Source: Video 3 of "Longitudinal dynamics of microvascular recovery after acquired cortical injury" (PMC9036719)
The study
The authors injure the cortex of adult mice, by contusion (a model of traumatic brain injury) or by aspiration, and follow the blood vessels and blood flow in living animals with head-mounted miniature microscopes and two-photon imaging.

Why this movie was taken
It follows endothelial cells and blood flow in the same injured cortex on successive days. The mouse is Tie2-Cre; Ai9, with a GRIN lens implanted right after a contusion injury. Red channel: tdTomato in vascular endothelial cells. Green channel: FITC-dextran injected into the tail vein, which labels blood plasma; red blood cells are unlabelled and appear dark. Both channels are shown in grey. Four panels: left 8 days post injury (dpi), right 9 dpi; top red, bottom green. Methods give a field of about 700 × 450 µm and 60 Hz recording; the movie has no scale bar or clock, and playback speed and whether the mouse was awake are not stated.

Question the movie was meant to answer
Which vessels in the injured cortex carry blood flow, and does this differ between the two days?

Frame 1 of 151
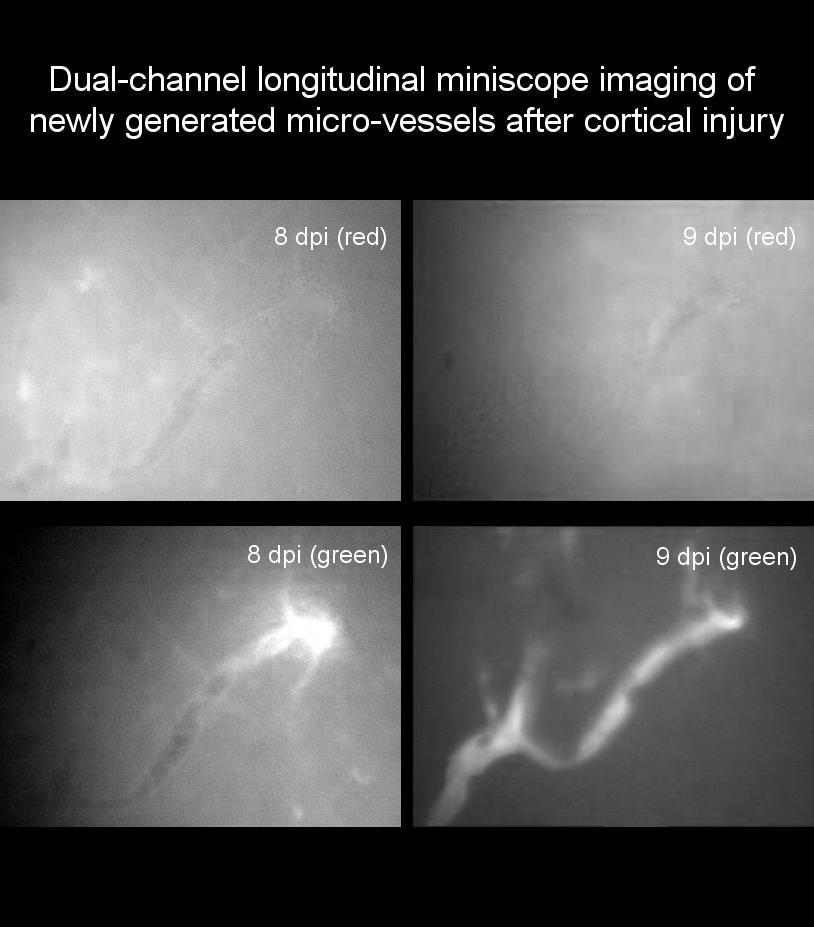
Blood vessels in the injured cortex are tubes of endothelial cells carrying plasma and red cells. Contusion tears many of them, and in injured brain generally, hypoxia-driven signals such as VEGF then make surviving endothelium sprout, form lumens and connect. A new tube delivers oxygen only once it joins a circuit with a pressure difference along it, so the experiment asks which tubes carry moving blood, and whether that changes within a day.

At 8 dpi, plasma is reaching only part of the main vessel: FITC-dextran fills its upper end, where short branches meet, while the lower stretch is a dark, mottled column. That stretch is probably packed with red cells and poor in labelled plasma, as in stagnant or very slow flow, though tracer that has not yet arrived would look similar. The haze around the bright end may be leaked dextran, since new vessels are often leaky, or out-of-focus blood.

At 9 dpi, dextran fills what looks like the same vessel along its length and continues through a bend into a branched neighbour, so plasma now has access throughout. The tdTomato endothelium is poorly resolved; the vessel shows mainly as a dark silhouette, probably from haemoglobin absorption. One frame shows filling; flow itself needs moving red-cell shadows.

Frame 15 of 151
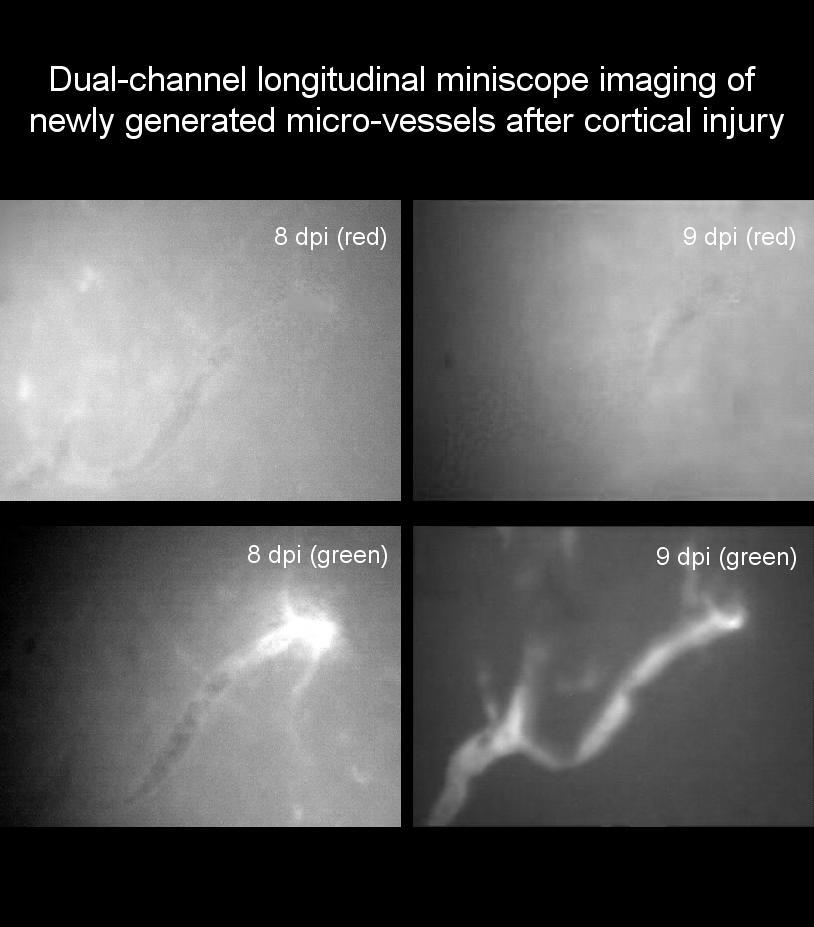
Red cells in the lower stretch of the 8 dpi vessel rock to and fro without going anywhere, so the stagnant blood I suggested looks likely. The dark bands and the brighter gaps between them slide together along the lumen by about 4 µm (by the stated field width), less than one red cell, and return to the same places every four or five frames. The walls and the side branch stay put, so the contents move inside a fixed tube, in time with what is probably the pulse. The silhouette in the tdTomato channel follows the same beat, as expected if haemoglobin in the column shades both channels. At frame 15 the column shifts slightly toward the dextran-rich end, which itself does not advance.

At 9 dpi blood flows. Faint light and dark streaks in the dextran pass from the trunk of the branched neighbour, through the bend and up the main vessel, about 30 µm per movie frame in the trunk and 70–75 µm in the upper main vessel. These are probably red-cell-rich and plasma-rich stretches. The dark spot in the neighbour stays put and is not passing blood.

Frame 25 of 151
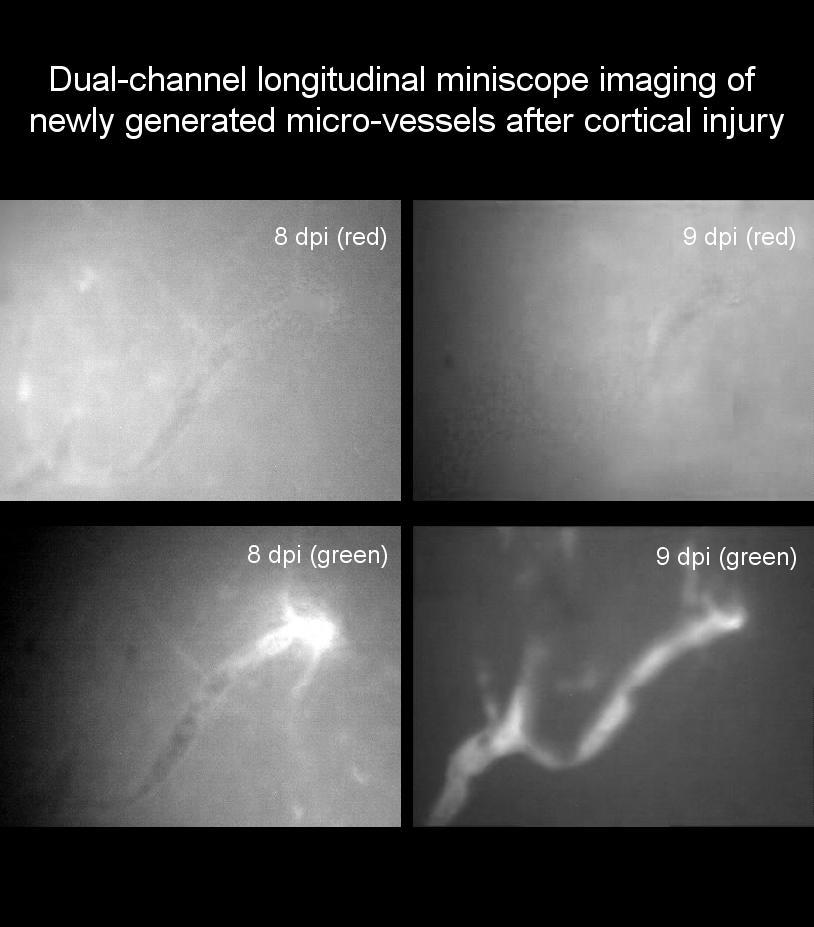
Red cells in the 8 dpi column stop rocking for a few frames and then resume. From frame 15 to about frame 20 the dark bands sit still, displaced a few micrometres toward the dextran-rich end, and by frame 21 the to-and-fro returns with the bands in their former places. The pause looks like missing beats: if each pulse pushes the column away from the bright end, it would recoil toward that end when a pulse fails to come. A breath could do the same. The background also brightens during the hold, so a slight change of focus may contribute.

The bands are the same ones before and after, so blood is not being replaced here. The bright upper end still has not spread downward, which fits a column with no through-flow, though vessel depth and haemoglobin shading may help set the boundary.

At 9 dpi the streaks keep coming from the neighbour's trunk and travelling up the main vessel. One contrasting stretch of blood enters the trunk a little after frame 20 and reaches the main vessel by frame 25, so plasma and cells cross the whole route within a few frames.

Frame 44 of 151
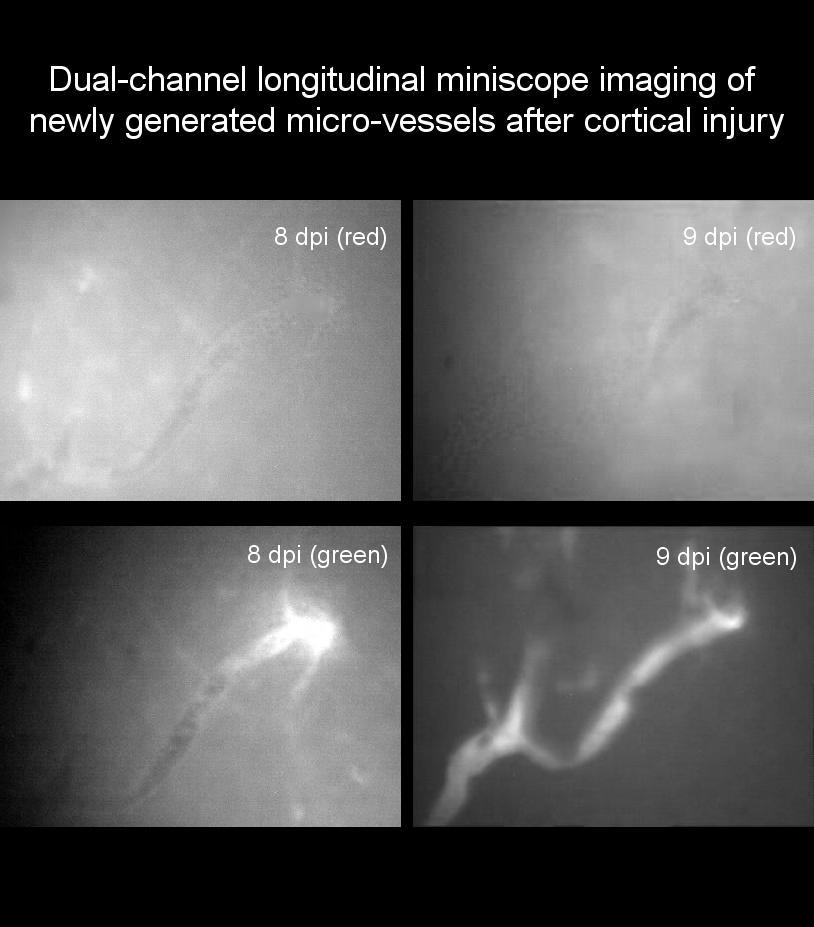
Red cells in the 8 dpi vessel rock through about four more beats without being carried away. The dark bands look like large beads in one frame and finer patches in another, but they slide the same few micrometres each way and come back to the same places, so the changes are phases of one repeating movement. The movement is larger near the dextran-rich end and fades down the lower stretch, as expected if the pulse enters from the bright end and the blood beyond cannot move on. The short branch that descends from the bright end rocks in step, so its blood probably has no through-flow either. The faint side branch stays fixed.

At 9 dpi flow continues from the neighbour's trunk through the bend to the upper end of the main vessel. The shifting mottling below the midway step is part of these travelling streaks. They speed up from about 30 µm per frame in the wider trunk to about 70 µm in the main vessel. The neighbour's thin upper side branch differs: its pattern jitters in place, so that branch may be open to the pulse without carrying through-flow.

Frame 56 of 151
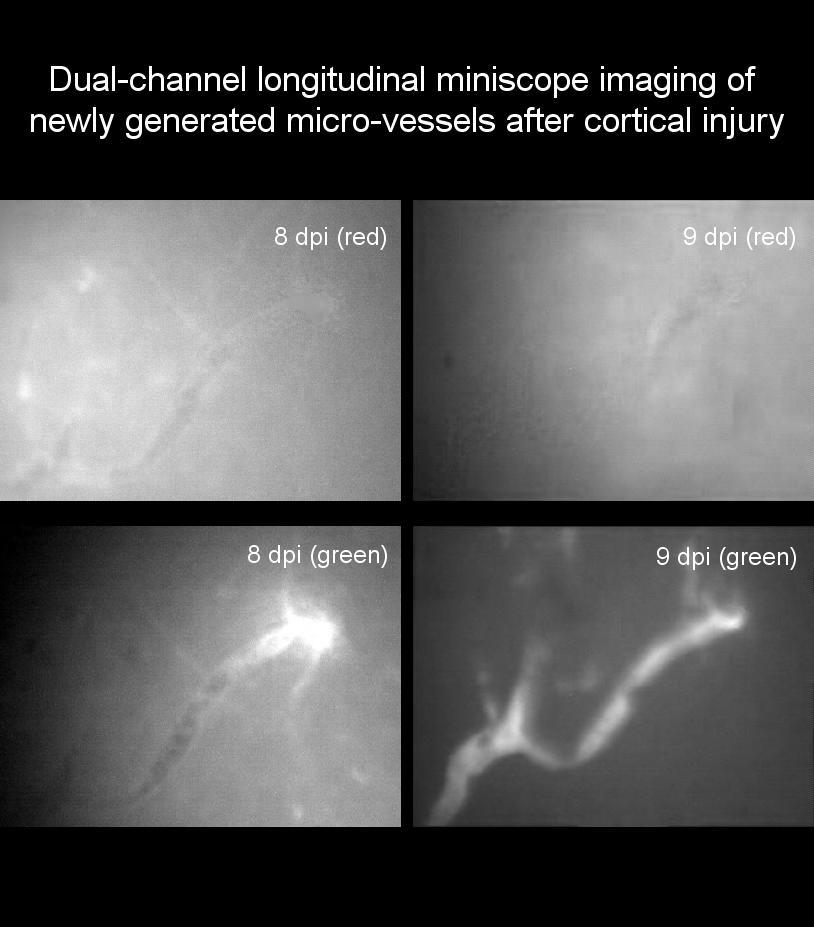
Red cells in the lower stretch of the 8 dpi vessel still rock in place, and frame 56 catches the column near the bright-end limit of a beat. The dark bands therefore look like a row of separate clumps with plasma-lit gaps, but they are the bands seen earlier. The topmost dark patch just below the dextran-rich segment is one of them: it stays with the column and shifts a little with every beat, so it is neither cells passing through nor a wholly fixed shadow. It is probably held cells.

The faint side branch shows as a thin line leading to that point in both the tdTomato and dextran channels, which suggests an endothelial tube containing plasma. It does not move when the column rocks, and nothing travels visibly along it, so no inflow is shown.

At 9 dpi streaks still pass from the neighbour's trunk to the upper end of the main vessel. The two days therefore differ in flow itself: trapped blood at 8 dpi, moving blood at 9 dpi, in what looks like the same vessel.

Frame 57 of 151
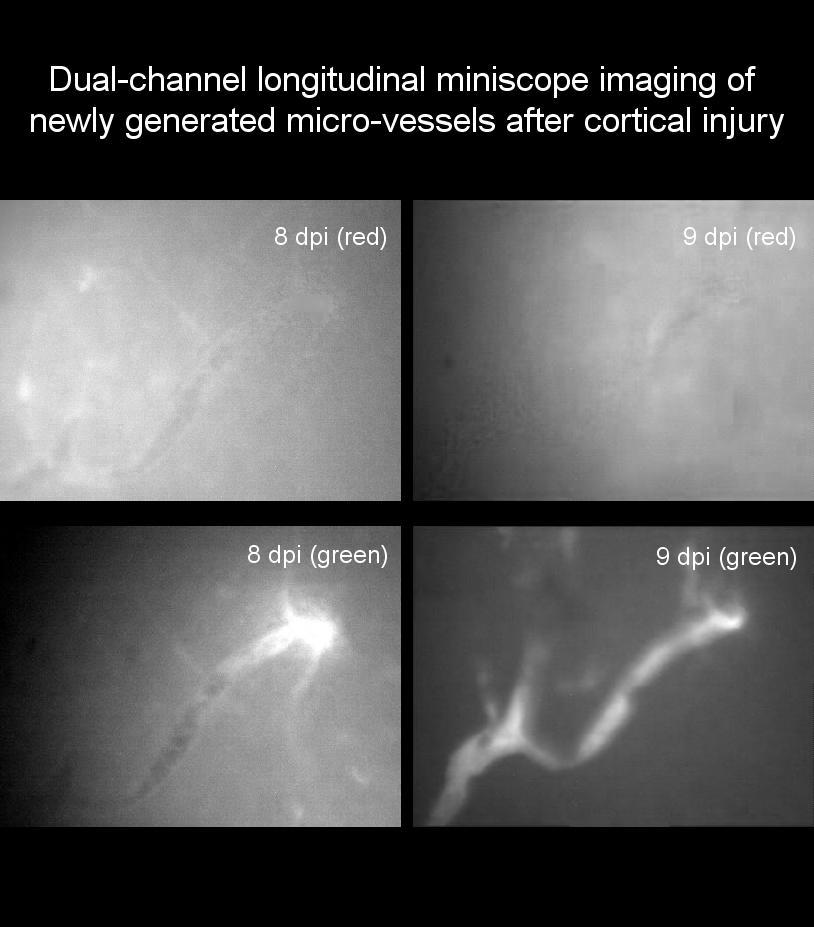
The red-cell column in the 8 dpi vessel slides away from the dextran-rich end in this single frame step, by about 3 µm, while the wall and branches stay put. This is the fast half of one beat. The clumps seem to merge only because the same dark bands have moved by part of their own width, and the tdTomato silhouette shifts with them.

The topmost patch moves down with the rest, still just below the dextran-rich segment. That makes a completely fixed shadow unlikely and fits cells held in the lumen. The quick slide followed by a slower return is what a pulse of pressure pushing on a closed column would give, so rapid change here is not a sign of rapid flow.

At 9 dpi the dextran-filled circuit looks unchanged. One step is too short to match the travelling streaks along the whole route, so it adds nothing to the flow already seen there.

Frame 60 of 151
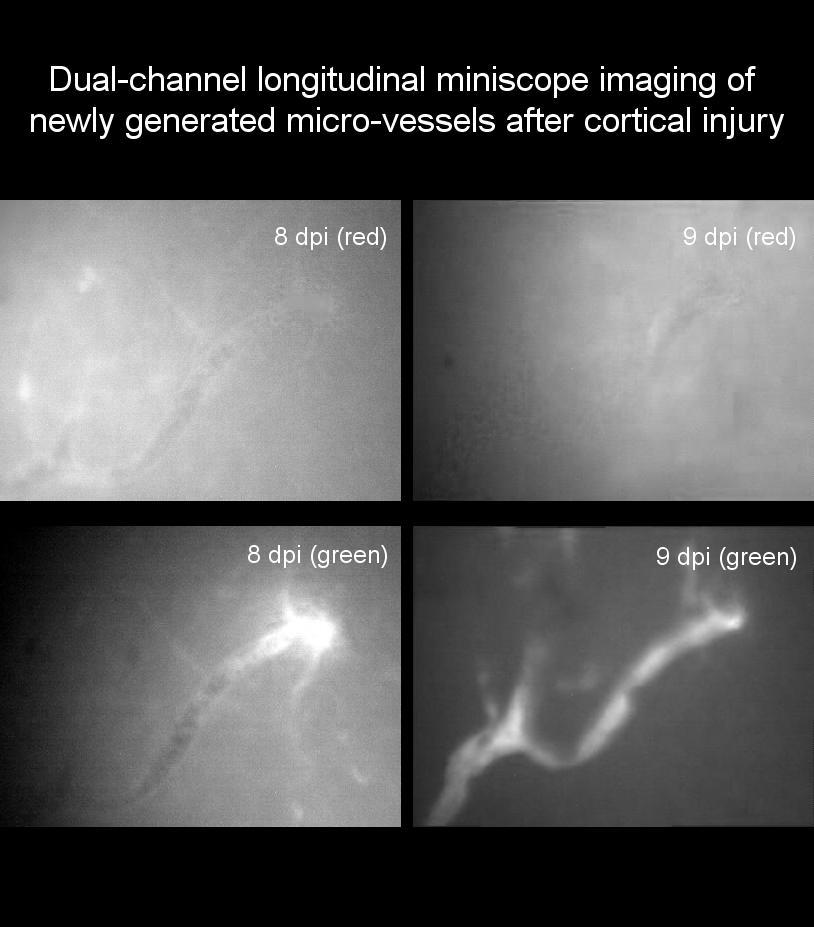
The red-cell column in the 8 dpi vessel lingers near the far end of its travel and starts to drift back toward the dextran-rich end, all within a few micrometres. The dark bands keep their order throughout. Their apparent loosening into finer patches comes from this small slide together with noise in a faint image. Fine dark mottling also reaches into the lower part of the dextran-rich upper segment and rocks with the rest, so red cells occupy both stretches, and the bright–dark boundary is not a sealed block between them.

The topmost patch returns to nearly its earlier place below the faint side branch as the column comes back, as expected for held cells that move with each beat.

At 9 dpi streaks again pass up the main vessel from the bend, about 70–80 µm per frame in its upper part. The circuit's outline moves slightly at the end of the interval, probably with a breath, and this does not alter the direction of the streaks.

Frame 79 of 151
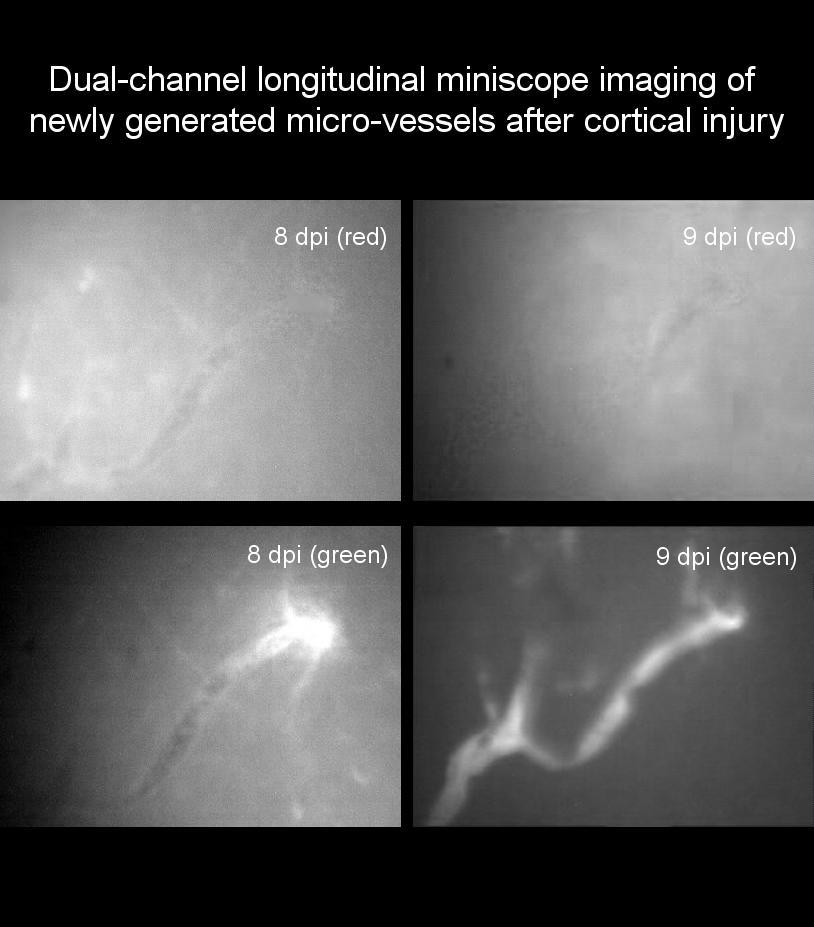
The red-cell column in the 8 dpi vessel rocks through two beats and then stalls completely for about six frames. From frame 71 to frame 76 the dark bands sit still, displaced toward the dextran-rich end, just as they did from frame 15 to frame 20, and the pattern is nearly identical in the two holds. The same cells are therefore still in place more than fifty frames later. That rules out steady replacement by passing blood, and again suggests a recoil when a beat or two is missed. Rocking then resumes, and frame 79 falls midway through a beat. The descending branch from the bright end holds and resumes together with the main vessel.

The vessel's width and the reach of the dextran-rich segment do not change, so neither constriction nor a fresh wave of plasma is involved.

At 9 dpi the streaks continue without a pause along trunk, bend and main vessel, still toward the upper end. The dark spot in the neighbour persists amid moving blood, which favours a tissue gap between branches over cells in the stream.

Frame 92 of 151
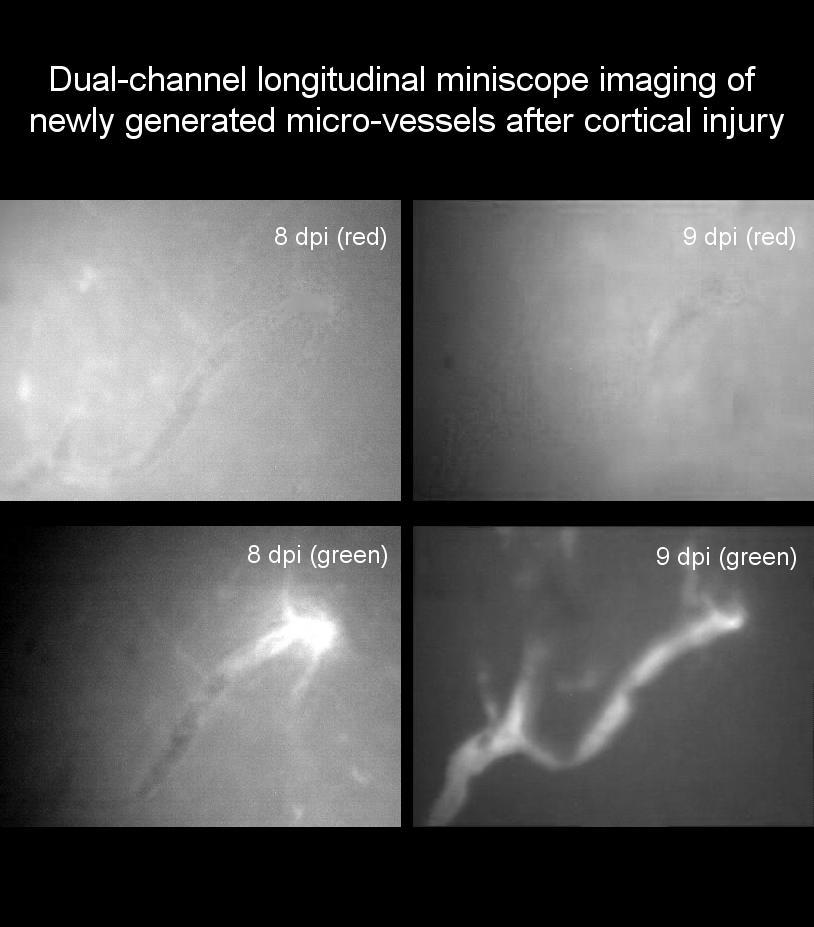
Red cells in the lower stretch of the 8 dpi vessel rock through about three beats and remain the same cells. Dark bands strengthen and fade at different points along the tube, which can look like a cluster travelling down from the branch, but each returns to its place and the column shows no net drift. The patch below the faint side branch is still among them, fading and sharpening as the column slides past the bright–dark boundary. At frame 92 the column sits toward its lower limit. Plasma does not clear it.

The tdTomato silhouette rocks on the same beat, though its contrast is so weak that band for band it does not always match the dextran pattern.

At 9 dpi streaks still run from the neighbour's trunk through the bend and up the main vessel at much the same pace. The midway step and the dark spot in the neighbour hold still while blood passes, so they belong to the vessel's shape or its surroundings and not to the stream.

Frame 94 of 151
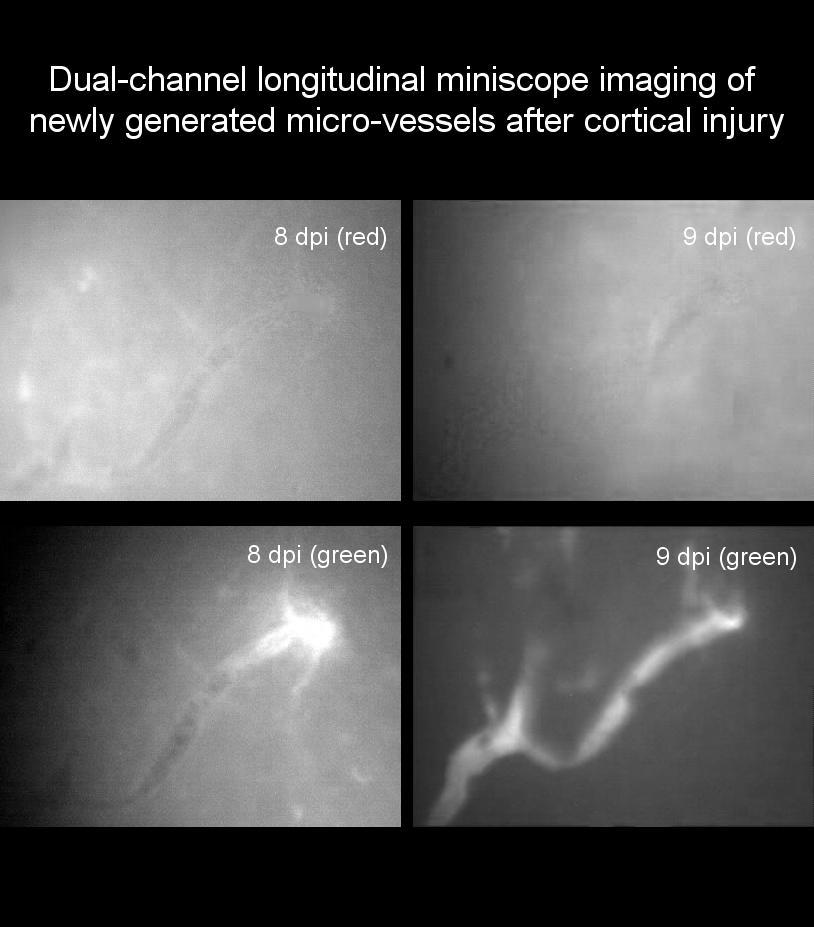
The red-cell column in the 8 dpi vessel slides back toward the dextran-rich end over these two frame steps, by about 4 µm, while the wall and branch points stay put. This is the return half of a beat. The dark patches look like a new chain of smaller clumps only because every band has moved together by part of its own width. Since the column slid the other way in other beats, this direction is not a direction of flow.

The tdTomato silhouette shifts in the same way, which again fits haemoglobin-rich cells shading both channels. The patch below the faint side branch moves with the column and remains in its usual place.

At 9 dpi the dextran-filled circuit looks unchanged. Two steps are too few to match streaks along the whole route, although those in the neighbour's trunk still move toward the junction.

